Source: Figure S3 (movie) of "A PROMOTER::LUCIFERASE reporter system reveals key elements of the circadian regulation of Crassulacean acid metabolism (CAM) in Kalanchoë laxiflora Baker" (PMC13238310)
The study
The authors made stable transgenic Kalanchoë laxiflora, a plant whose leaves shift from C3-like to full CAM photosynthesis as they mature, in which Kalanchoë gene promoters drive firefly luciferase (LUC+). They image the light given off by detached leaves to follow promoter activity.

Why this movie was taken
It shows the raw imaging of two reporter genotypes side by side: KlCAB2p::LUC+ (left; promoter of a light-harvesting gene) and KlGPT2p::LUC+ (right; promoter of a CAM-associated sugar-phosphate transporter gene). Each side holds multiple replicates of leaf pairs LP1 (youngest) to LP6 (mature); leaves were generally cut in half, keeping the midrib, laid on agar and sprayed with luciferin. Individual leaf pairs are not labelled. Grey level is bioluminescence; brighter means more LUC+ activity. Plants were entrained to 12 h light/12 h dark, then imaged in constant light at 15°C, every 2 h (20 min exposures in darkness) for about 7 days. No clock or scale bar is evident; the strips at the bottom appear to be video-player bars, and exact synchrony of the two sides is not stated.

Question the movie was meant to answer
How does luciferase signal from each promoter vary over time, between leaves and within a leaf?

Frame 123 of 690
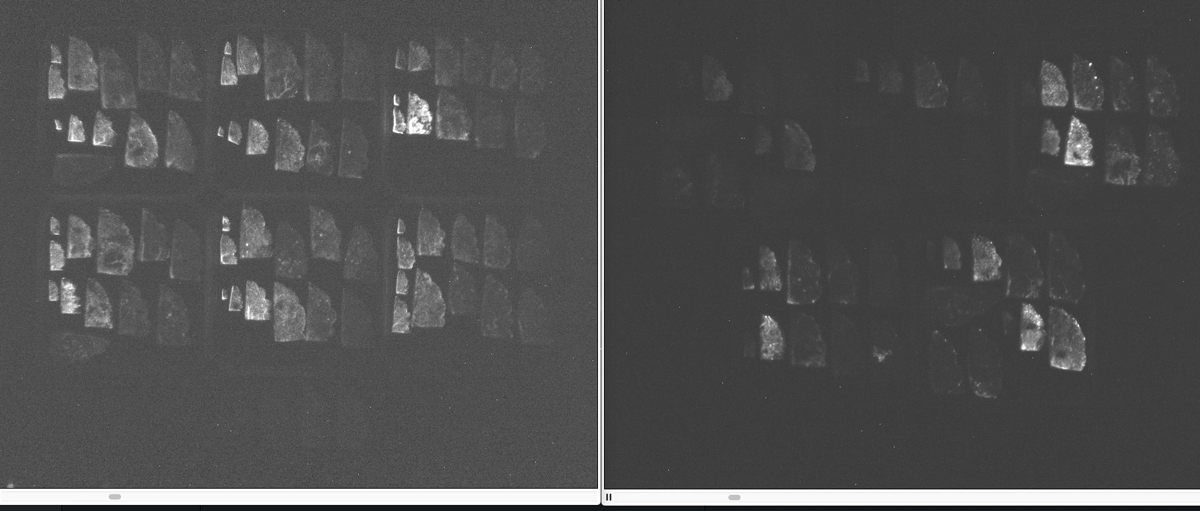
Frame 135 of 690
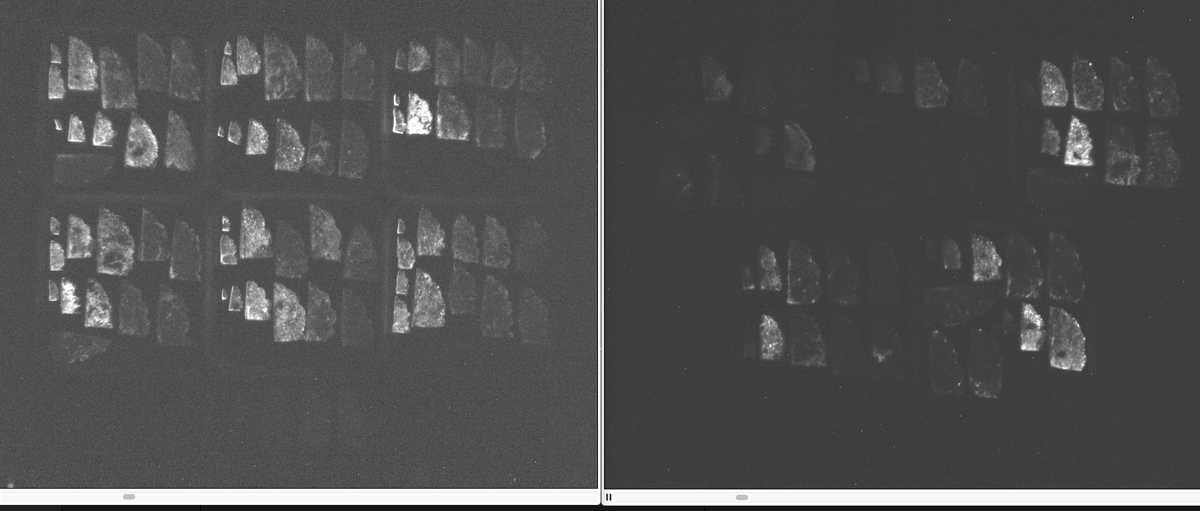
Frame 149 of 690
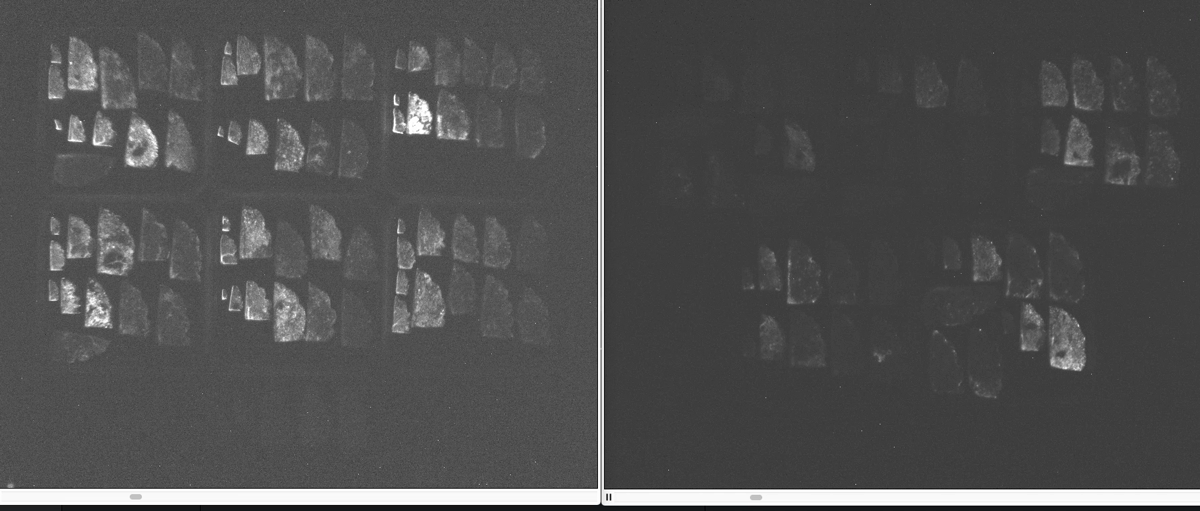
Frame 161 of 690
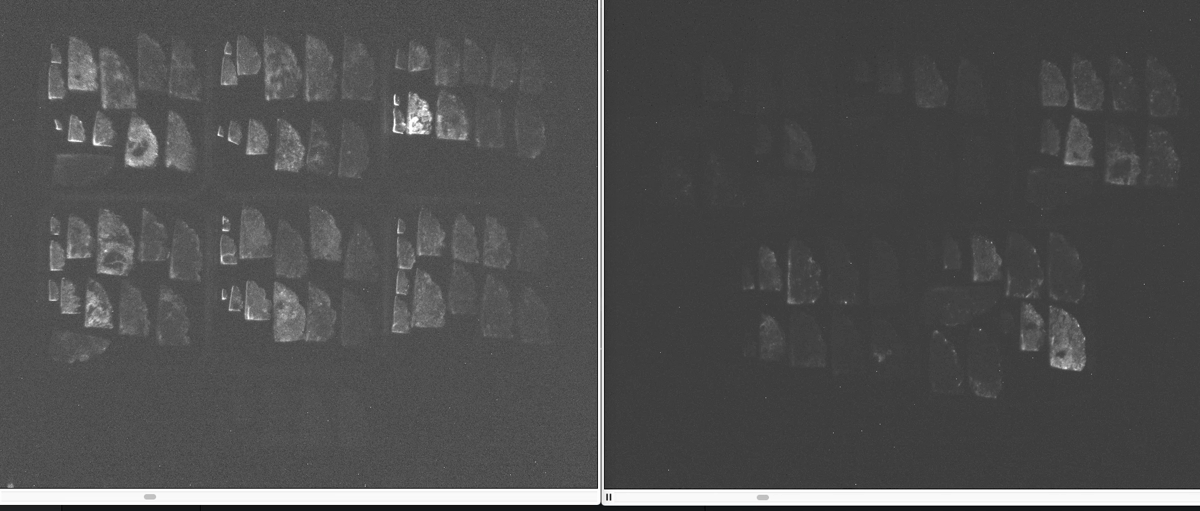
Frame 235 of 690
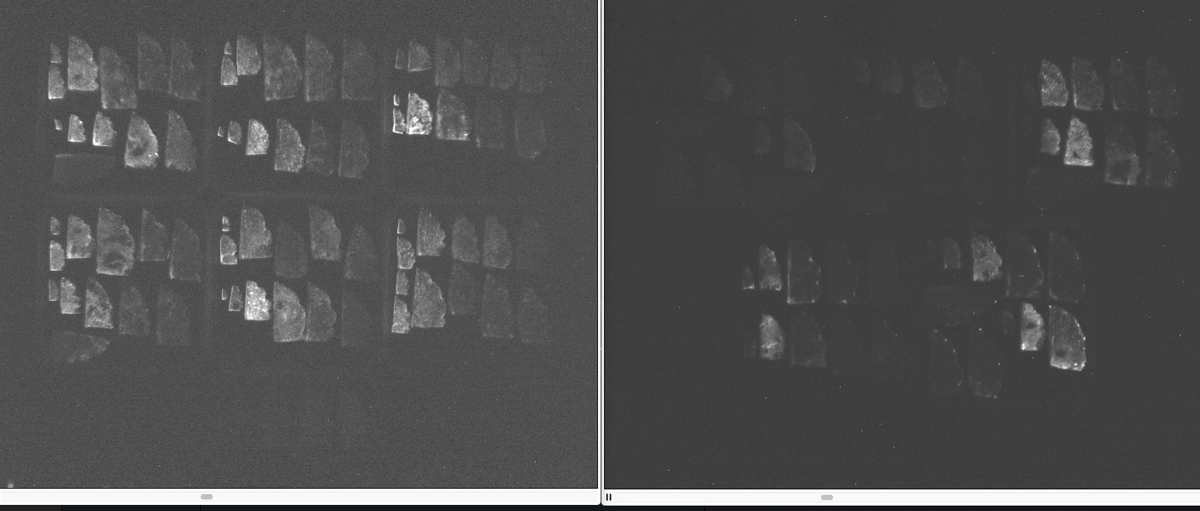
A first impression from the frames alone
Large, presumably mature leaves lag small ones by several hours in every cycle at nearly the same period. Seen: small halves turn up and down first (frames 135, 149, 259, 357, 383, 469, 555, 641) while large halves are still moving the other way. The lag neither closes nor clearly grows over about six cycles, so it is a stable phase offset. It appears with both promoters, so it probably lies in the clock or a shared output, or in luciferase turnover, and not in one promoter. My notes cite the opposite age effect in Arabidopsis. Leaf size stands in for leaf pair, which is unlabelled.

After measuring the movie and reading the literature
Older Kalanchoë leaves peak later than young ones
In cut Kalanchoë leaves kept in constant light, the reporter glow of older, larger leaves peaks a few hours after that of young leaves and slips further behind over the week, a late peak the source paper already reports.

Clock transcripts, luciferase decay and light/dark phase by leaf pair cannot be read from this movie, so why older leaves are late is untested. That they are late is seen. I reduced the movie to its distinct 2-hour images and measured every half leaf. The KlCAB2p side has 12 rows of six halves, small to large, which I read as LP1 to LP6 of one plant; this is inferred, and matches the layout in Figure 1B. In the first 52-hour window, LP4-LP6 are later than their own LP2 in 36 of 36 halves, and LP3 in 11 of 12. On the KlGPT2p side LP3-LP5 are later in 15 of 15 halves in five usable rows. Two ends of one KlCAB2p half agree to -0.13 +/- 0.83 h.

The claim that the lag stays fixed fails for LP4-LP6. It grows in 35 of 36 KlCAB2p halves by harmonic fit, and at 0.71-0.85 h per cycle by cross-correlation, a method that reads a synthetic fixed shift as flat. Picked peaks show little growth and LP3 growth is slight, so the first reader's impression is understandable. 'Small first' also fails for LP1, which leads LP2 on day one in 8 of 12 rows and later trails it.

An early delay plus a longer period describes KlCAB2p best. On day one, LP4-LP6 peak later than LP2 in 28 of 36 halves, but earlier in 6, and that day follows spraying and release to constant light. Slower luciferase loss is unlikely to be the whole cause for KlCAB2p: relative amplitude exceeds its prediction in 35 of 36 halves and the lag grows. Yet only 18 of 36 fall too fast for it in later cycles, and for KlGPT2p it is not excluded. In a related species under light/dark, CAB2 transcript shows no visible delay in LP6, which does not favour a lag set by entrainment. A clock-level cause is inference only.

The paper already reports this. Its text says KlCAB2p peaks later in older leaves and links that to a longer LP6 period; Figure 3B plots the first-day order; the title of Figure S6, not supplied, names both promoters. Older Arabidopsis leaves show the opposite, a shorter period and advanced peak; wheat and Brassica periods also shorten. What is left is small: separating early delay from period drift, and a lag correlating with leaf size, significant within two of four KlCAB2p leaf pairs.

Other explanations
1. Slower luciferase turnover in old leaves as the whole cause (KlCAB2p about 12%; KlGPT2p about 25%). FOR: smoother, broader old waveforms; in KlGPT2p the filter is not excluded (amplitude above its prediction in only 3/5 LP4 and 3/5 LP5; decline too fast for it in 1/5 LP4 and 3/5 LP5 in later cycles). AGAINST, KlCAB2p LP4-LP6: amplitude above prediction in 35/36; lag grows in 35/36, where a fixed filter gives a fixed lag; decline too fast in 21/36 on day one and 18/36 in later cycles. So about half the halves give no speed evidence either way. Amplitude test assumes the same relative promoter rhythm in young and old leaves and a linear display. The direct test is decay after blocking synthesis; not possible here. A partial contribution remains open.

2. Longer period alone, no early delay (about 25%). FOR: the paper's emphasis; day-one lag absent or reversed in 8/36. AGAINST: day-one lag in 28/36, and 12/12 for LP3.

3. Luciferin uptake or wounding (under 10% as whole cause; may distort day one). AGAINST: lag lasts a week; leaves sprayed about 18 h earlier.

4. Stray light, brightness, saturation (under 3%). Saturated pixels at most 2.6% of a half; spill from young neighbours should advance old leaves (inference). Against this dismissal: within KlCAB2p LP6 lag does correlate with brightness (rho 0.66, p 0.02).

5. Mixing of within-leaf waves (under 5%). KlCAB2p LP4 pixels 8.0-10.2 h, LP2 2.6-4.2 h (10-90%).

6. Size rather than age. Rank coefficients size 0.61, position 0.15 (KlCAB2p), 0.54 and 0.35 (KlGPT2p); within leaf pair, significant only for LP3 and LP6 of KlCAB2p (rho 0.69, 0.71). Size may be a finer maturity marker; not separable.

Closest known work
Nearest: PMC13238310, the source (opened). Same: later peaks with leaf age, longer KlCAB2p period in LP6. Left over: per-cycle lag, early delay apart from period, and a lag correlating with leaf size.

PMC4861015 (opened), Arabidopsis: opposite; period about 1 h shorter and peak advanced in older leaves, no significant phase change under diurnal conditions.

PMC6530173 (opened), wheat and Brassica delayed fluorescence: period shorter in older leaves; phase by leaf age not reported in the passages read.

PMC8935279 (opened), seedling clock model: local light sensitivity gives different periods and phases, even under light/dark; organs, not leaf ages.

PMC12897691 (not opened, abstract opening only): K. fedtschenkoi transcriptomes in light/dark and constant light; leaf age not mentioned in the part shown.

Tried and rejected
Automatic thresholding merged touching halves, so boxes were set by hand. Damped-cosine fits failed for some dim KlGPT2p halves (NaN, 94 and 129 h), so no mean KlGPT2p period difference is claimed. The five-cycle cross-correlation slope (1.1-1.3 h/cycle) is dropped: the dim last cycle inflated it; four cycles give 0.71-0.85. The KlGPT2p top-bottom null is poor for LP5 (2.3 h, SD 3.1). My first claim that decline speed counts strongly against turnover is weakened: only 18/36 KlCAB2p LP4-LP6 halves fall too fast once day one is left out, and taking a maximum favours noise. Eight searches showed no other plant report of later phase in older leaves among the titles and openings returned.

